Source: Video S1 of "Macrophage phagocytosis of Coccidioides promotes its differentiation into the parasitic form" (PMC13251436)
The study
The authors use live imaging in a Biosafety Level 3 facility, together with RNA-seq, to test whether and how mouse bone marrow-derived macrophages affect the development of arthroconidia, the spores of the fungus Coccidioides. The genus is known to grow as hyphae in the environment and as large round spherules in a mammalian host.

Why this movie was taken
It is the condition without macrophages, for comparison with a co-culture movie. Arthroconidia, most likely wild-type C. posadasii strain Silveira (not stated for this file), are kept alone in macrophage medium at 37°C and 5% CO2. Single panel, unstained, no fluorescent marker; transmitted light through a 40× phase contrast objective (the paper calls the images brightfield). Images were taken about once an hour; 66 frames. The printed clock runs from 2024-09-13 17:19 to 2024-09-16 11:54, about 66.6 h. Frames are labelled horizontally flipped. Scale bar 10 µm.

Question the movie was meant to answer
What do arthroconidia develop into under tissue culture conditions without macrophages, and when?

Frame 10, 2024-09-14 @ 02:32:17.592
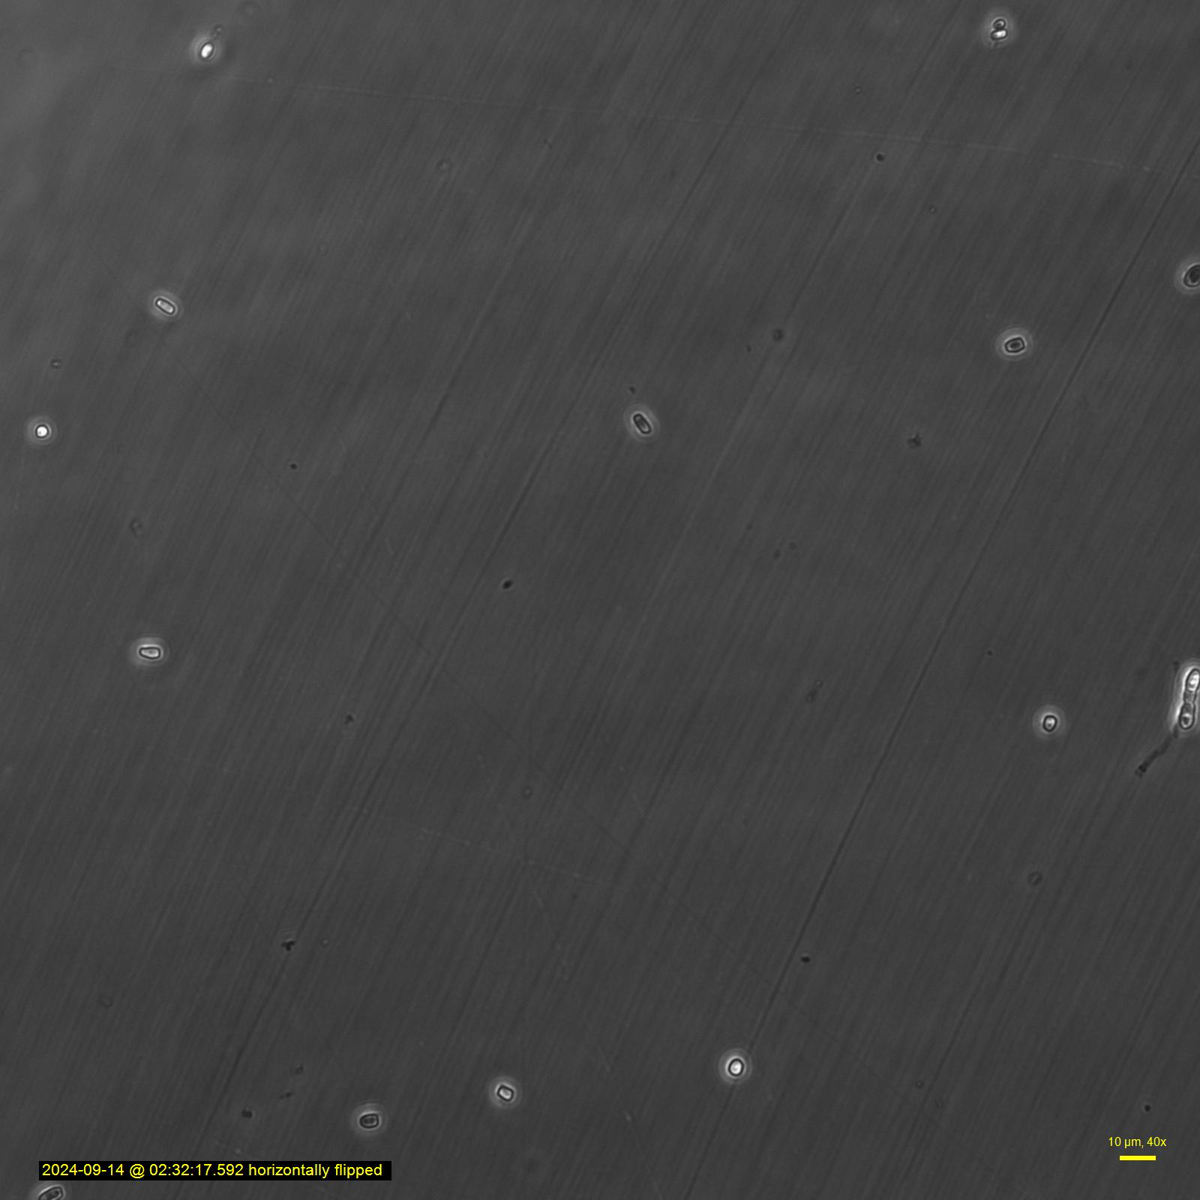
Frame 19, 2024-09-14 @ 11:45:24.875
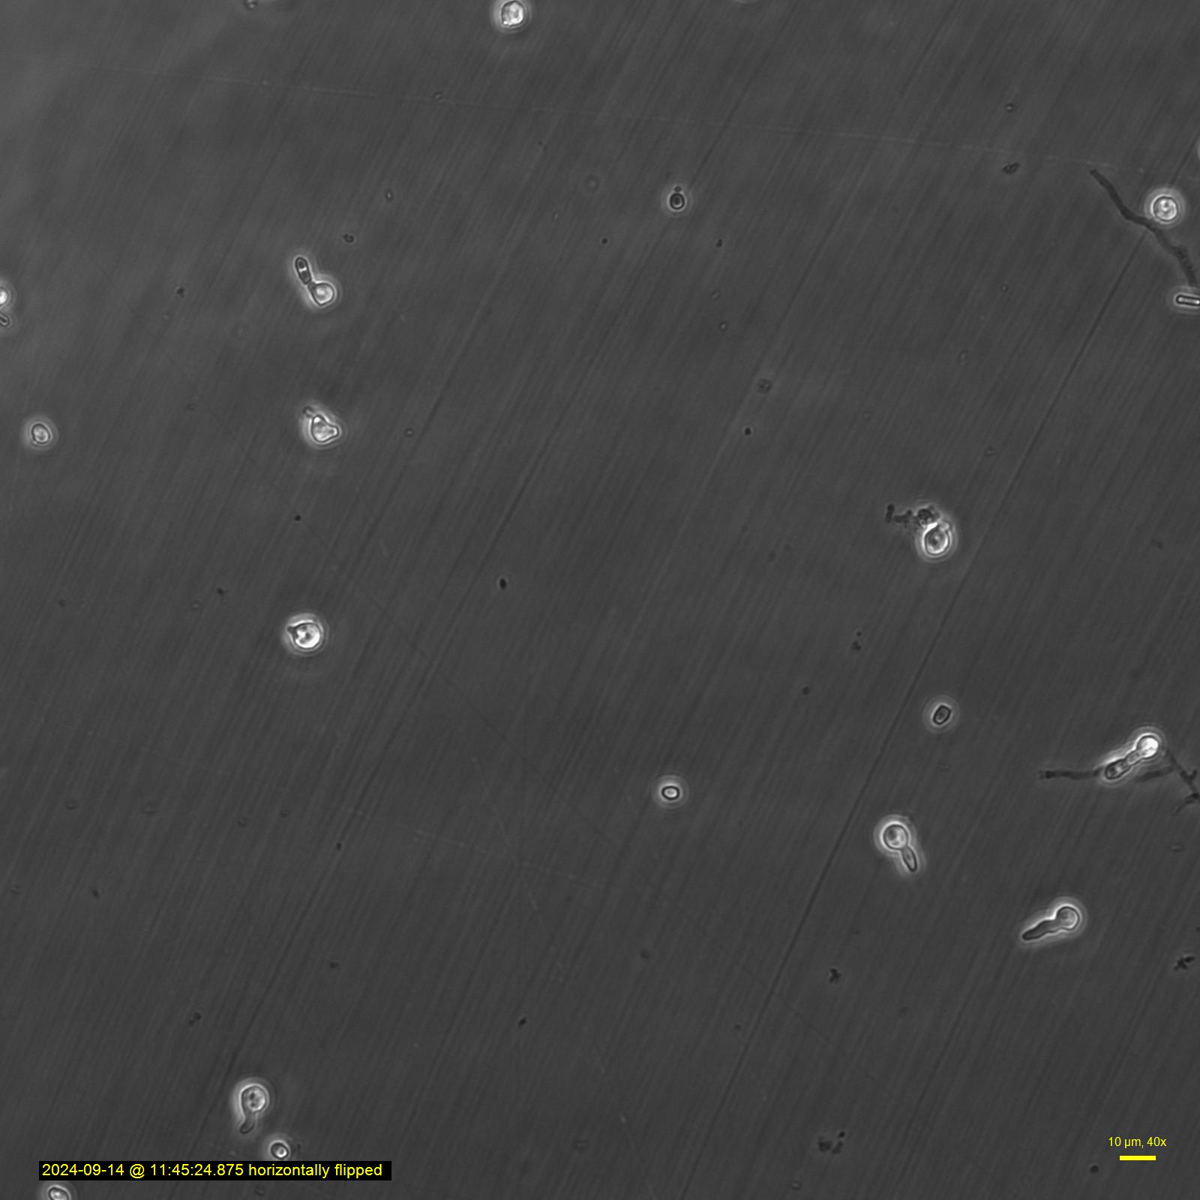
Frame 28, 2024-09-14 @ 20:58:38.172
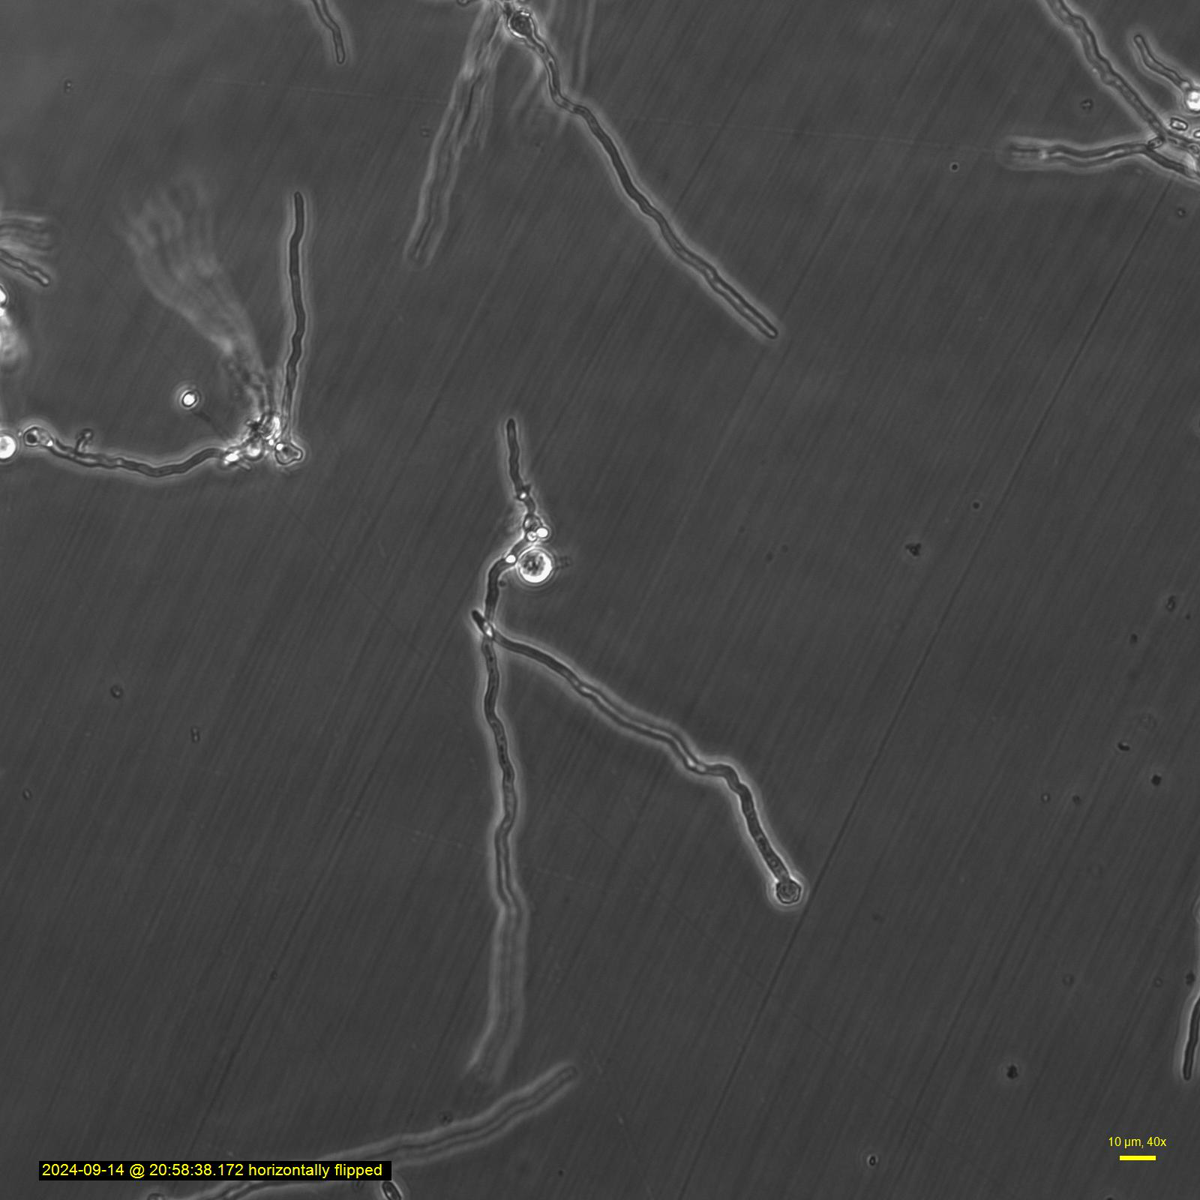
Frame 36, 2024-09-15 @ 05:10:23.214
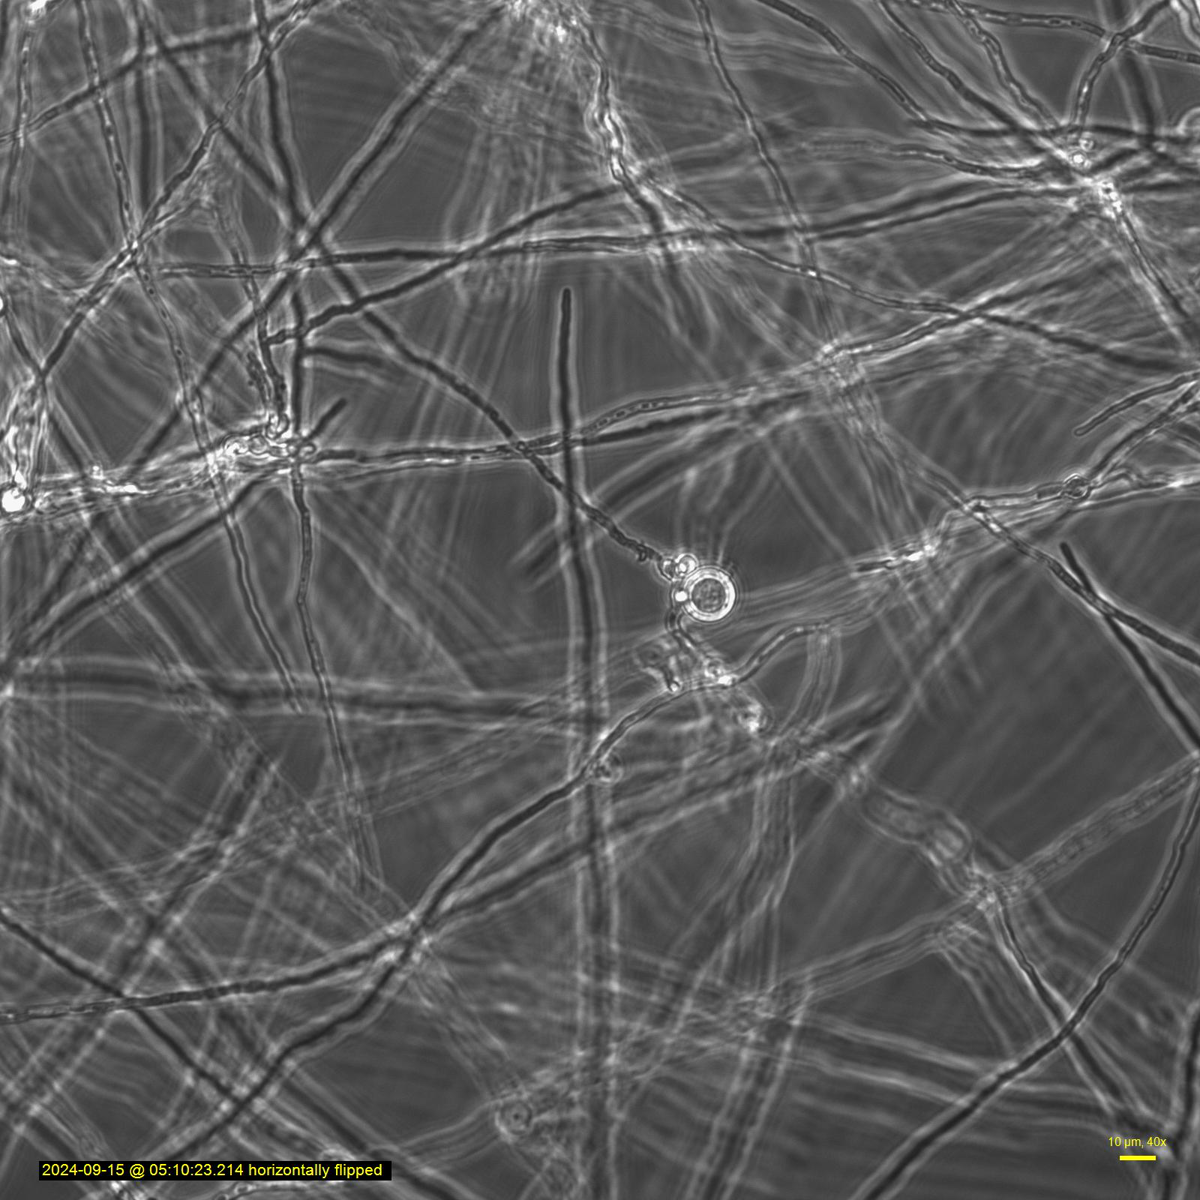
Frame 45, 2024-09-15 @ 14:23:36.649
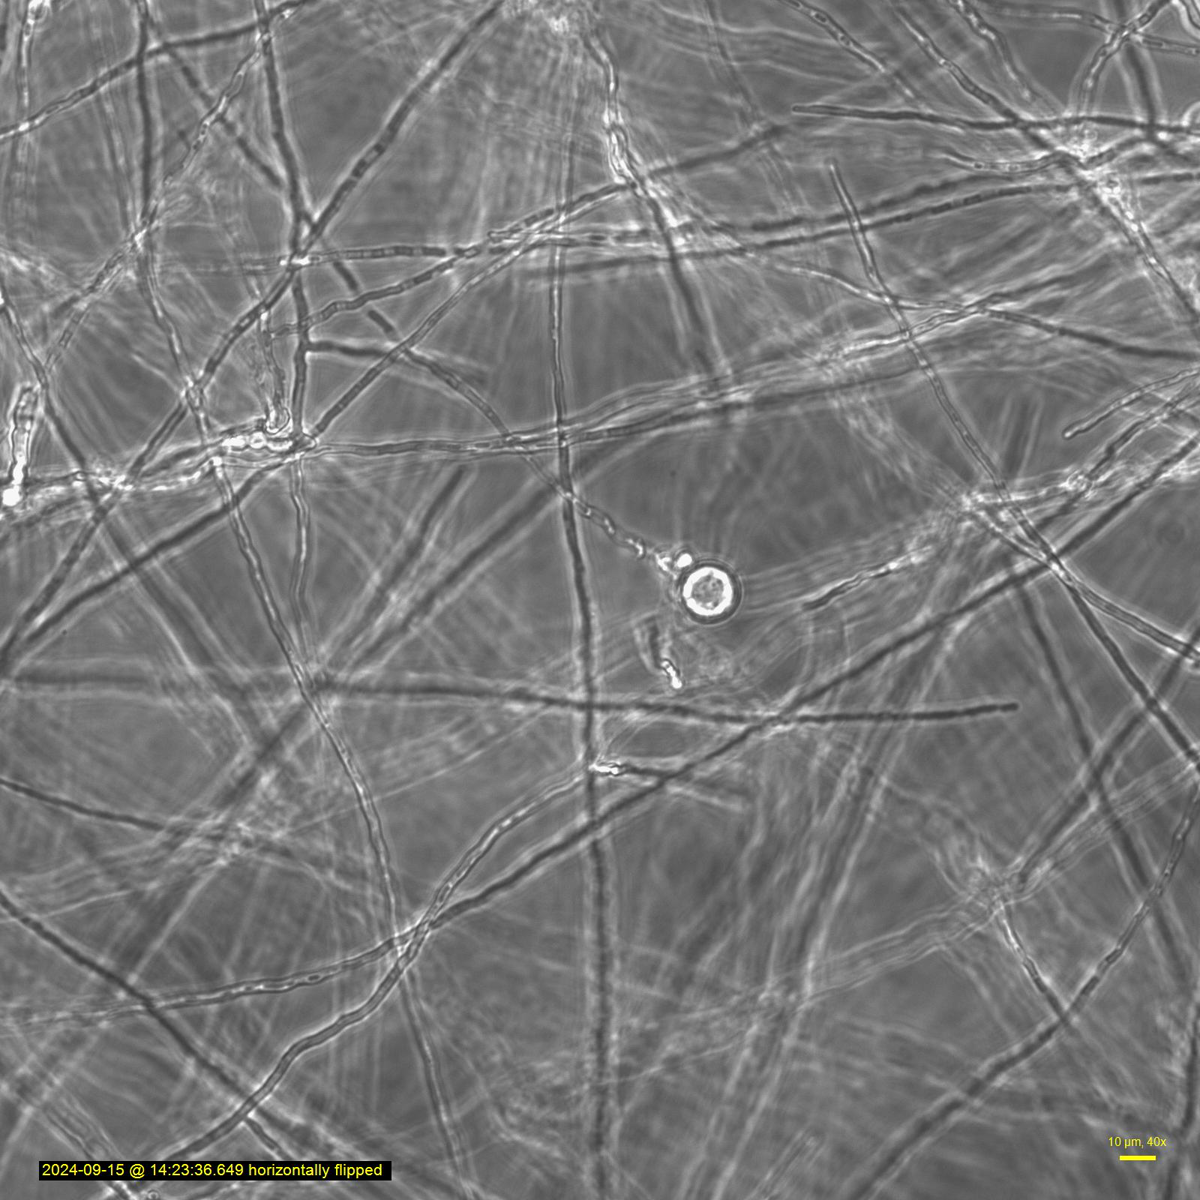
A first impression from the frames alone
One cell swells isotropically to about 14 µm while cells touching it form fast hyphae. From frame 23 the round cell sits in a clump whose other members push out one germ tube and later, by frames 25-27, a second tube from the opposite side. The round cell roughly doubles in diameter up to frame 34 with no proven tube of its own. Temperature, CO2 and medium are effectively shared across a few micrometres, so those bulk factors alone cannot explain the two outcomes. Inference: cell-intrinsic state (age, nuclear number, wall damage or polarity failure) may set the fate, giving a low background rate of spherule-like swelling without macrophages. A blurred tube near its edge at about 31 h keeps an alternative open.

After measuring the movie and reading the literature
Rare spherule among hyphae, already arrowed in paper
Without macrophages, one fungal spore in a clump swelled to a ball about 13-14 µm wide while filaments grew beside it, and the paper itself arrows this very ball as its example of a rare spherule.

What could not be tested comes first. This is one cell in one movie, with no nuclear or wall stain, no transcripts and no z-stack. Neither its identity nor the cause of its fate can be proven here.

Coccidioides spores either polarise into hyphae or swell evenly into spherules. In this macrophage-free movie most become hyphae, but one cell at the field centre keeps swelling. Its diameter is 5.8 µm at frame 22, 8.6 µm at frame 28, 12.2 µm at frame 34 and 14.0 µm at frame 36, then stays at 13-14 µm for about 30 hours. Eight early frames were unusable, so the step between frames 28 and 34 is not resolved. The first fit was unstable. The same measurement on 12 other spores gave 4.3-8.5 µm, with imperfect circles, and on a known large spherule in the macrophage movie rose from 19.2 to 39.6 µm, with one clear failure. So the doubling is real, and this cell stops at about a third of the other's width.

The neighbours were described only partly correctly. One long tube is present at frames 22-23 and a second grows on the opposite side at frames 25-28. But a gap separates the round cell from its neighbour at frame 22, clear apposition comes only at frame 26, and two or three small bodies never show a tube. I did not measure hyphal speed.

A defocused tube appears between frames 30 and 31. At frame 31 its projected midline meets the round cell's upper edge; at frame 34 it lies nearer a small body. Its origin is undecided, so a late-germinating swollen spore remains a rival.

The source paper already reports this event. The text says spores alone rarely form spherules, the Video S1 legend notes one spherule in the frame, and Fig 1A places an arrowhead on this same cell. Fig 1C, 2A, 2F, 3A and 3E plot the low background count, Fig 2D and 3C show none, and Fig 1D plots the smaller size. Figs 4-5 treat the macrophage-free culture in bulk as hyphae. Fig S1 shows induced spherules.

The proposed 'low background rate' is therefore published. Cell-intrinsic state as the cause is untested: shared bulk medium does not exclude micrometre-scale cues. Earlier bulk work shows that spore density and production temperature shift the spherule-hypha mix, which is compatible with either view.

Verdict: a real, ordinary event already in the source paper. The one unreported detail is a possible hypha leaving the cell counted as a spherule, and that is unresolved.

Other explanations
1. Swollen arthroconidium that germinates late (about 25%). For: at f31 the tube's projected midline meets the round cell's upper edge, and swelling ends within about five hours. Against: at f34 the midline lies nearer a small body; no neck or septum seen; no depth.
2. Arrested or dying cell swelling passively (about 5%). For: long plateau with a thick bright rim. Against: granular content retained.
3. Focus or halo artefact: rejected for the overall size change (5.8-8.6 µm at f22-28 against 13-14 µm at f36-66, and arrowed in Fig 1A), not rejected for the single step between f28 and f34.
4. Local cause of the fate (contact, crowding, secreted or depleted factors): not excluded. Shared bulk medium does not rule out cues at micrometre scale. The cell was unpolarised before clear apposition, which weakens but does not exclude contact.

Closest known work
PMC13251436 (source, opened) is nearest: same cell, called a spherule. Left over: only the single-cell time course, the neighbours and the unresolved tube.
PMC11776725 (opened, whole abstract): same group; spherules without host cells are fewer and generally smaller; no single-cell fates.
PMC11774042 (passages opened): inducing cultures hold both spherules and hyphae; the mix changes with spore density and with the temperature at which spores were made. Bulk, inducing conditions.
PMC12077801 (passages opened): isotropic swelling in about 25% of arthroconidia at 8 h and a small proportion of hyphae on days 4-6. Bulk, inducing conditions.
PMC9145405 (passages opened): a spherule-adapted Silveira strain gives spherule-mycelium mixtures and reverts to hyphae in some media. Different strain and media.
PMC4009063 (passages opened): spherules and hyphae coexist in patient lung; not time-resolved.

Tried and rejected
Whole-circle radial fit: locked on inner rings; replaced by fits on the neighbour-free arc with overlays, 8 early frames still unusable. Tracing the tube by flank peaks: f31 and f34 disagree on its base. Germling fits: circles often off the wall, so only a range is used. A spore-based rate was not attempted because the field drifts until about f29. Hyphal speed was not measured.

